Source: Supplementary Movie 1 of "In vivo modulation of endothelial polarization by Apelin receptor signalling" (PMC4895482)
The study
The authors made a transgenic zebrafish line that labels the Golgi apparatus in endothelial cells, the cells lining blood vessels. They film living embryos to follow where the Golgi lies relative to the nucleus, and test what blood flow and a receptor signalling pathway do to this position.

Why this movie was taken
It is part of the first validation of the line, during vessel development and endothelial cell migration. The embryo is Tg(kdrl:NLS-EGFP);Tg(fli1a:B4GALT1-mCherry), with no treatment mentioned. Green is EGFP in endothelial nuclei; red is mCherry fused to a Golgi-targeting part of human B4GALT1, in endothelial Golgi. Confocal time-lapse, single panel, starting at 36 h post fertilization according to the caption. The printed clock, read as hours:minutes:seconds, runs from 0:00:00 to 15:40:09; the frame interval is not stated. Scale bar 50 µm. Orientation is not stated for this movie (the paper's figures have anterior left, dorsal up).

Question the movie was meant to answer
Where is the Golgi relative to the nucleus in endothelial cells over time, and does its position relate to cell movement?

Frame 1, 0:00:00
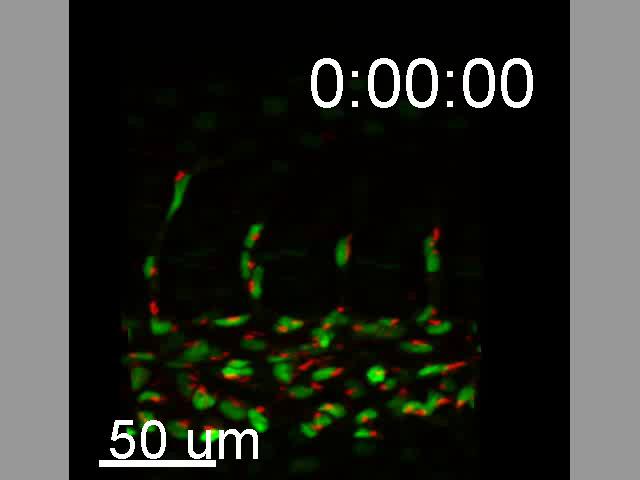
This is the trunk or tail vasculature of a living zebrafish embryo, probably the tail, since the axial bed is broad and plexus-like. Endothelial cells of the axial vessels (artery above, vein or venous plexus below, if dorsal is up) form the dense lower band. From it, intersegmental vessels climb between the somites. In other work, a VEGF-guided tip cell leads each sprout and stalk cells follow, before neighbouring sprouts join dorsally and carry flow. NLS-EGFP marks each endothelial nucleus, and B4GALT1-mCherry marks the Golgi, which sorts and ships membrane and adhesion proteins and usually lies near the centrosome. The nucleus-to-Golgi direction therefore reads out a cell's front-rear axis, and the movie asks whether that axis matches movement.

The four sprouts have nuclei at different heights: the leftmost has a stretched nucleus far dorsally, while the others have nuclei only partway up, fitting head-to-tail maturation if anterior is left. With cytoplasm barely visible, each sprout's true length is uncertain. The leading cells of the leftmost and rightmost sprouts carry their Golgi dorsal to the nucleus, as expected for cells heading that way. Polarity is not uniform, though: other sprout cells hold it beside the nucleus, and the axial cells point in mixed directions. In that crowded band, Golgi and nucleus cannot always be paired. One frame cannot yet show movement or flow.

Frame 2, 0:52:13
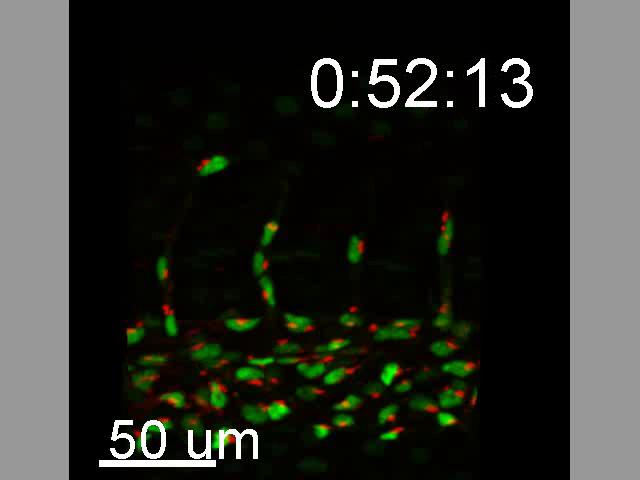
Dorsal movement and Golgi position agree in some sprouts but not all. The whole trunk has shifted sideways, so movement is judged against neighbouring sprouts. In the rightmost sprout, the leading nucleus climbed roughly 8 µm with its Golgi still dorsal, as expected if the Golgi faces the front. At the base of the leftmost sprout, a nucleus that lay along the axial vessel now stands upright beneath its Golgi, so this cell is probably being drawn into the sprout.

The top nucleus of the second sprout barely advanced, but its Golgi shifted from the nuclear flank to the dorsal tip, perhaps reorienting ahead of migration. Faint cytoplasm already reaches about 25 µm dorsal to this nucleus, so the cell's front lies well ahead of it. The third sprout's cell kept its Golgi lateral and stayed put.

The leftmost leading nucleus travelled furthest, about 16 µm, and turned oblique. It passed its Golgi, which now trails on the opposite side. The cell may be turning to form the dorsal longitudinal vessel, with polarity lagging or reversing. Axial nuclei rearranged too much to track individually.

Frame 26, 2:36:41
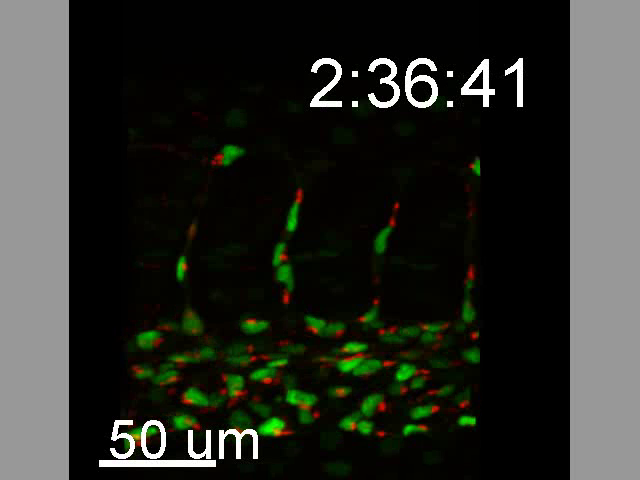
In the sprouts, the Golgi now often reorients dorsally before the nucleus moves, supporting the earlier guess. In the second sprout, the top cell's Golgi moved beyond the nuclear tip first, and the nucleus then climbed about 6 µm. In the third, the lateral Golgi swung up and stretched ahead, and the nucleus followed by only about 4 µm. Microtubules probably carry the Golgi forward. A reoriented centrosome may help but need not lead, since endothelial cells in other work polarise and move without one (PMC5898915).

The rightmost leading nucleus accelerated, rising about 30 µm in total to the dorsal level, where its Golgi now lies beside it, though the image edge cuts the cell. A follower stands upright at that sprout's base, Golgi dorsal. The lowest cell of the second sprout breaks the rule, rising about 6 µm with its Golgi ventral; it may be pulled along, or polarising against flow not visible here.

The leftmost top cell's Golgi has kept its side, so lag is less likely. Its sprout's basal cell did not climb, correcting my earlier reading: it rounded, then its EGFP and Golgi signals became diffuse, possibly mitosis.

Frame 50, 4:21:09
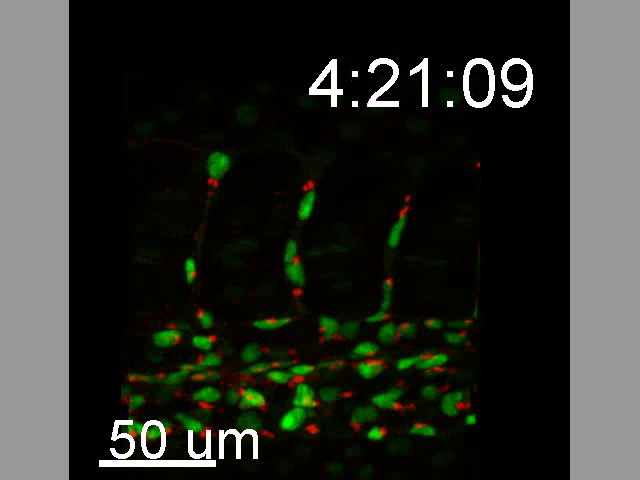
A new cell is entering the third sprout from the axial vessel, Golgi first. Its Golgi rose about 9 µm up the stalk, and its nucleus stretched upright beneath it, while a flat nucleus remains at the base, probably a neighbour that overlapped it before. The top nuclei of the second and third sprouts climbed about 3–5 µm with the Golgi still ahead. Above the second sprout's top nucleus, faint cytoplasm now branches into a T at the dorsal level, so this cell is probably reaching for its neighbours to begin the dorsal longitudinal vessel.

The leftmost top cell has reversed. Its Golgi swung ventrally, and its rounded nucleus then dropped about 4 µm toward it, so my guess that this cell was turning into the dorsal vessel now looks weaker. In other work, endothelial cells of intersegmental vessels polarise against flow, but migrated against it only in venous ones (PMC6294260). A ventral Golgi would fit dorsal-going arterial flow, but flow is not visible here.

The diffuse cell at that sprout's base became two nuclei, now about 9 µm apart, supporting mitosis; the dorsal daughter carries its Golgi dorsally. The second sprout's lowest cell keeps its ventral Golgi and hardly moved. The rightmost sprout has largely drifted out of view.

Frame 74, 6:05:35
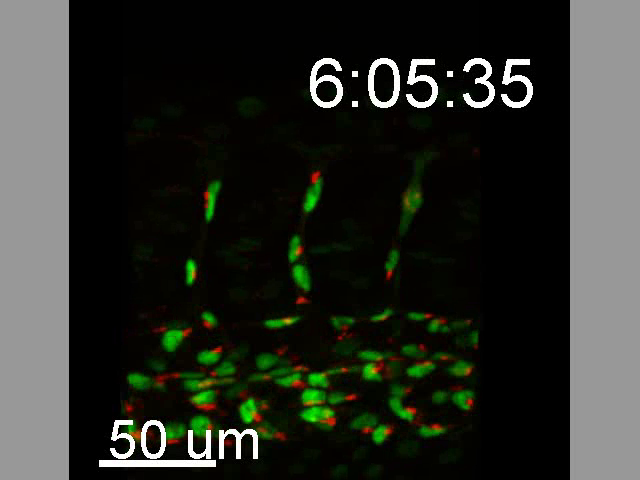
The leading cell of the third sprout is probably entering mitosis. Its compact NLS-EGFP nucleus has given way to signal filling a spindle-shaped cell, and its dorsal Golgi has dispersed, as expected when the nuclear envelope breaks down and the Golgi fragments. Daughters are not yet visible.

Beneath it, the newly entered cell has climbed about 15 µm, mostly in the first half. Its nucleus passed its slow-moving Golgi, which now trails ventrally. So Golgi-first entry did not persist; the nucleus may be pulled dorsally, or the cell is repolarising.

In the leftmost sprout, the top cell's reversal has strengthened. Its Golgi stayed on the ventral side while the nucleus stretched, dropped about 15 µm and caught up alongside it, so here the Golgi again preceded movement. The dorsal daughter at the base has switched its Golgi to ventral, without clear movement yet.

In the second sprout, the top cell climbs another 4–5 µm behind its Golgi, while the lowest keeps its Golgi ventral. Flow could explain the ventral bias, but remains unseen.

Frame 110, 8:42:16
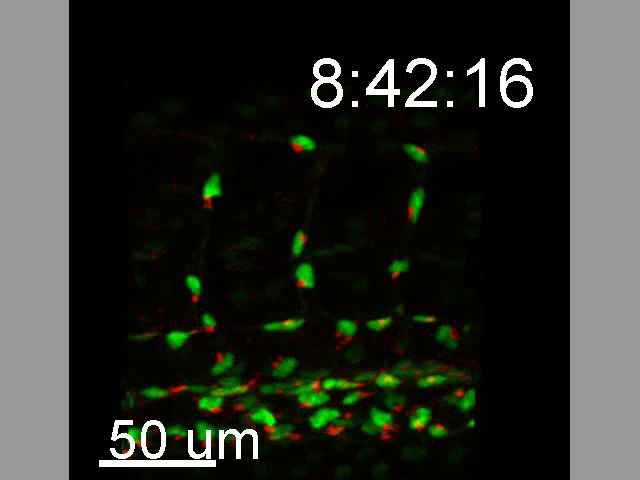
The third sprout's leading cell has completed mitosis: two compact NLS-EGFP nuclei about 16 µm apart replaced the diffuse cell, confirming the division. Each daughter rebuilt a Golgi on the side facing away from its sister, then they separated further. The dorsal daughter now lies obliquely at the dorsal level, while the ventral one stretched along the stalk with its Golgi ventral before edging back dorsally.

In the second sprout, the top cell's Golgi first turned sideways above the nucleus; the nucleus then climbed quickly, about 23 µm overall, and turned the same way. It probably joined the forming dorsal longitudinal vessel, whose faint outline now extends along the dorsal level on both sides of it, leaving a long nucleus-free stalk.

In the leftmost sprout, the lower stalk cell first moved its Golgi from the nuclear flank to the ventral tip, and its nucleus then dropped about 4–5 µm. The basal daughter, whose Golgi had switched earlier, stayed put. The top cell breaks the pattern: its nucleus shortened and shifted dorsally, leaving its Golgi ventral, so the descent has stalled. Most cells remaining in the stalks now hold their Golgi ventrally, consistent with polarising against dorsal-going flow, though flow remains unseen.

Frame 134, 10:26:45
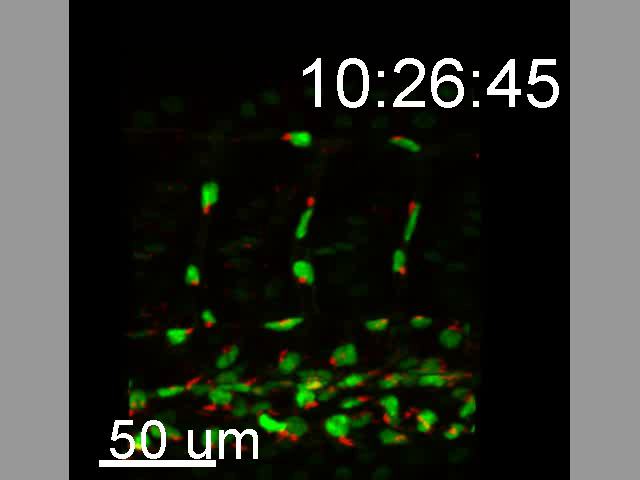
The second sprout is refilling its nucleus-free stalk, again Golgi first. Its upper stalk cell sent its Golgi up about 7 µm while the nucleus barely moved; the stretched nucleus then climbed, about 8 µm in all, with its Golgi still ahead. The cell below stayed put, Golgi ventral.

The third sprout's ventral daughter does the opposite: its Golgi slid along the flank to the dorsal tip, then its nucleus lengthened and dropped about 8 µm. Crowding or junctional pull may position this nucleus, since the lower neighbour rose slightly with its Golgi trailing. The leftmost sprout's lower cell likewise rose about 4 µm, Golgi ventral, while its top cell resumed a small descent. The ventral bias I noted is therefore neither stable nor a reliable predictor of movement.

Dorsally, a continuous faint outline now spans from the leftmost to the second stalk, so their cells have probably met to form the dorsal longitudinal vessel. The third sprout's cell swung its Golgi to its other end and moved about 5 µm that way; the second sprout's cell now points the same way, suggesting shared polarity along this vessel. An upper axial cell apparently dropped about 11 µm with its Golgi ventral.

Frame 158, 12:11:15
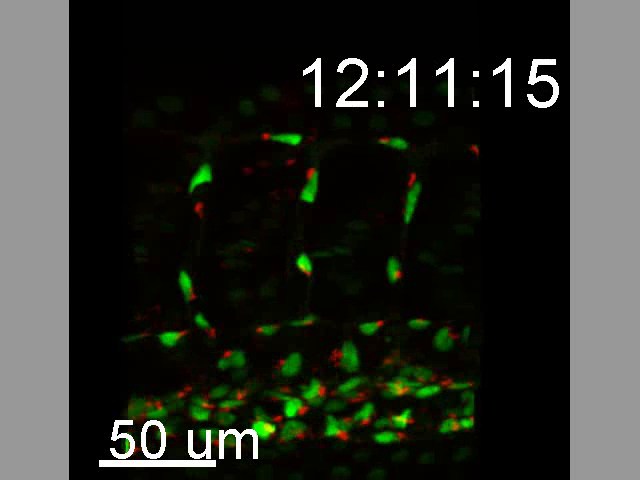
Cells in two sprouts are moving dorsally behind their Golgi, so cell rearrangement continues after the dorsal vessel begins forming. The second sprout's upper stalk nucleus climbed steadily about 15 µm, its Golgi still ahead. The third sprout's upper nucleus first rose about 12 µm, drawing level with its Golgi, then slipped back 3–4 µm and stretched beneath it. Its Golgi kept advancing, so its earlier nuclear drop was not a lasting change of direction. Along the dorsal vessel, both cells moved about 4 µm the way their Golgi point, supporting shared polarity.

The leftmost sprout's lower cell descended only about 3 µm toward its ventral Golgi, while the top nucleus rose about 7 µm away from its own, now clearly separated. Dorsal junctional pull may move that nucleus; in other work, cells lacking functional VE-cadherin junctions rearrange their sprout nuclei more slowly (PMC6119192). The second sprout's lowest cell also rose slightly, Golgi ventral.

Below the second sprout, one elongated axial nucleus gave way to two smaller ones, each with its own Golgi. This is probably a division, although mitosis was not caught and overlapping neighbours could have separated.

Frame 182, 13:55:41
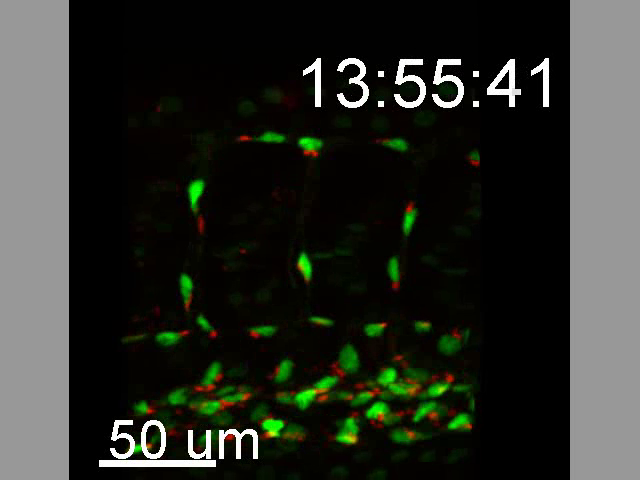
The second sprout's upper cell has reached the dorsal vessel, but not behind its Golgi. Its nucleus first climbed about 16 µm past a nearly stationary Golgi, reversing the cell's axis. It then flattened along the vessel while the Golgi followed upward, still ventral. The nucleus may have been carried by actomyosin or junctional pull, while the Golgi re-anchored toward the stalk. The stalk is again nucleus-free down to its lowest cell.

The third sprout's upper cell retreated: its nucleus slipped steadily down about 8 µm and its dorsal Golgi dropped about 12 µm. This weakens my view that its earlier drop was temporary. Below it, the other cell's nucleus stayed put while its Golgi moved to the ventral tip.

The leftmost top nucleus resumed descending, about 7 µm in two similar steps, while its ventral Golgi moved mostly in the second, so dorsal pull did not prevail. Here the nucleus started toward a Golgi already placed ventrally. In the dorsal vessel, the second sprout's earlier arrival advanced about 7 µm behind its Golgi, but the third's barely moved despite similar polarity. Golgi position therefore often matches movement but does not dictate it.

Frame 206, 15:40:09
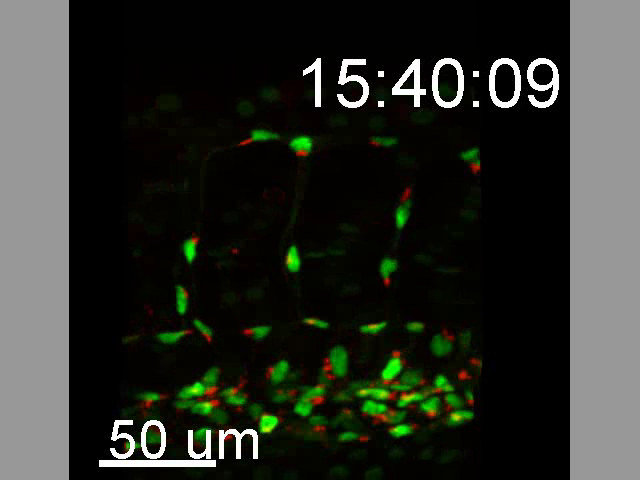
The leftmost sprout's top cell makes its largest retreat, dropping about 24 µm, nearly all in the first half. It began toward its ventral Golgi but overtook it: the Golgi fell only about 7 µm and now sits at the dorsal tip. The lower nucleus slipped about 5 µm while its Golgi moved from ventral tip to upper flank. These nuclei are probably pulled ventrally while each Golgi stays anchored or repolarises. The long nucleus-free upper stalk continues as a faint outline into the dorsal vessel, supporting a connection between the two, though neither lumen nor flow is shown.

In the third sprout, the upper Golgi stretched about 6 µm dorsally and the nucleus then rose only about 2 µm, so its retreat has at least paused. Its lower cell and its dorsal-vessel cell moved little, keeping their polarity. In the dorsal vessel, the second sprout's first arrival advanced about 8 µm toward the leftmost stalk behind its Golgi, then slipped back at least 4 µm with the Golgi still pointing forward. A stable Golgi direction therefore did not prevent a reversal.

Over the movie, the Golgi often turns ahead of migration, but nuclei can overtake it, so it is a changeable marker of direction.

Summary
Endothelial cells build intersegmental vessels by climbing from the axial vessels, dividing and rearranging. The Golgi gives a changeable readout of each cell's front. At 0:00:00, nuclei in the four sprouts stood at different heights. By 2:36:41, the top cells of the second and third sprouts had their Golgi dorsal, and their nuclei followed. A cell entered the third sprout Golgi-first at 4:21:09, while the leftmost top cell turned its Golgi ventrally and descended behind it, and the second sprout's faint cytoplasm branched at the dorsal level. The third sprout's leader entered probable mitosis at 6:05:35 and was two cells by 8:42:16, when nuclei also lay at the dorsal level. Most stalk cells then held their Golgi ventrally, but this bias did not last. By 10:26:45, a continuous faint outline linked the leftmost and second stalks, probably the dorsal longitudinal vessel. By 12:11:15, two cells along the dorsal level pointed and moved the same way; one later slipped back. By 15:40:09, the leftmost top nucleus had dropped past its Golgi. Flow was never visible.

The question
The movie answers this partly. The Golgi usually lies at one nuclear tip or flank, with no fixed side: dorsal in many climbing leaders (0:00:00, 2:36:41), mostly ventral in stalk cells at 8:42:16, and mixed at 15:40:09. It often turns before the nucleus moves the same way, as in the second and third sprouts by 2:36:41, the leftmost top cell by 6:05:35, the leftmost lower cell by 8:42:16 and the second sprout's stalk cell at 10:26:45 to 12:11:15. Exceptions are clear: nuclei overtook their Golgi at 13:55:41 and 15:40:09, and a dorsal-vessel cell slipped back with its Golgi still forward by 15:40:09. Position is therefore related to movement but does not dictate it. Images about 52 minutes apart, few sprout cells, crowded axial cells and barely visible cell outlines prevent a firmer answer.

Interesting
First, the two daughters in the third sprout rebuilt their Golgi on sides facing away from each other, then separated (6:05:35 to 8:42:16). Division may set opposed polarity through the inherited spindle poles. The division is clear, the cause a guess from one example: after the leftmost basal division (seen by 4:21:09), the dorsal daughter's Golgi faced away from its sister but the ventral one's lay to the side. Centrosome labelling across many divisions would test it.

Second, nuclei passed slow or nearly stationary Golgi (second sprout at 13:55:41, leftmost at 15:40:09). Nuclei may be pulled by actomyosin or junctions while the Golgi stays anchored; in other work, VE-cadherin mutants rearrange sprout nuclei more slowly (PMC6119192). I am fairly sure of the overtaking, not the mechanism. Membrane and junction markers, with local myosin inhibition or laser cuts, would test it.

Third, from about 6:05:35, flattened nuclei line the dorsal edge of the axial vessels, with sparse large oval nuclei beneath; at 12:11:15 three of these oval cells carry their Golgi on the same side, a fourth on the other. If anterior is left, the three point against arterial flow, as reported for intersegmental vessels (PMC6294260). Confidence is low, since orientation and flow are not shown and tilt of the embryo could also separate the layers. A lumen dye, an artery marker and stopping the heartbeat would test it.

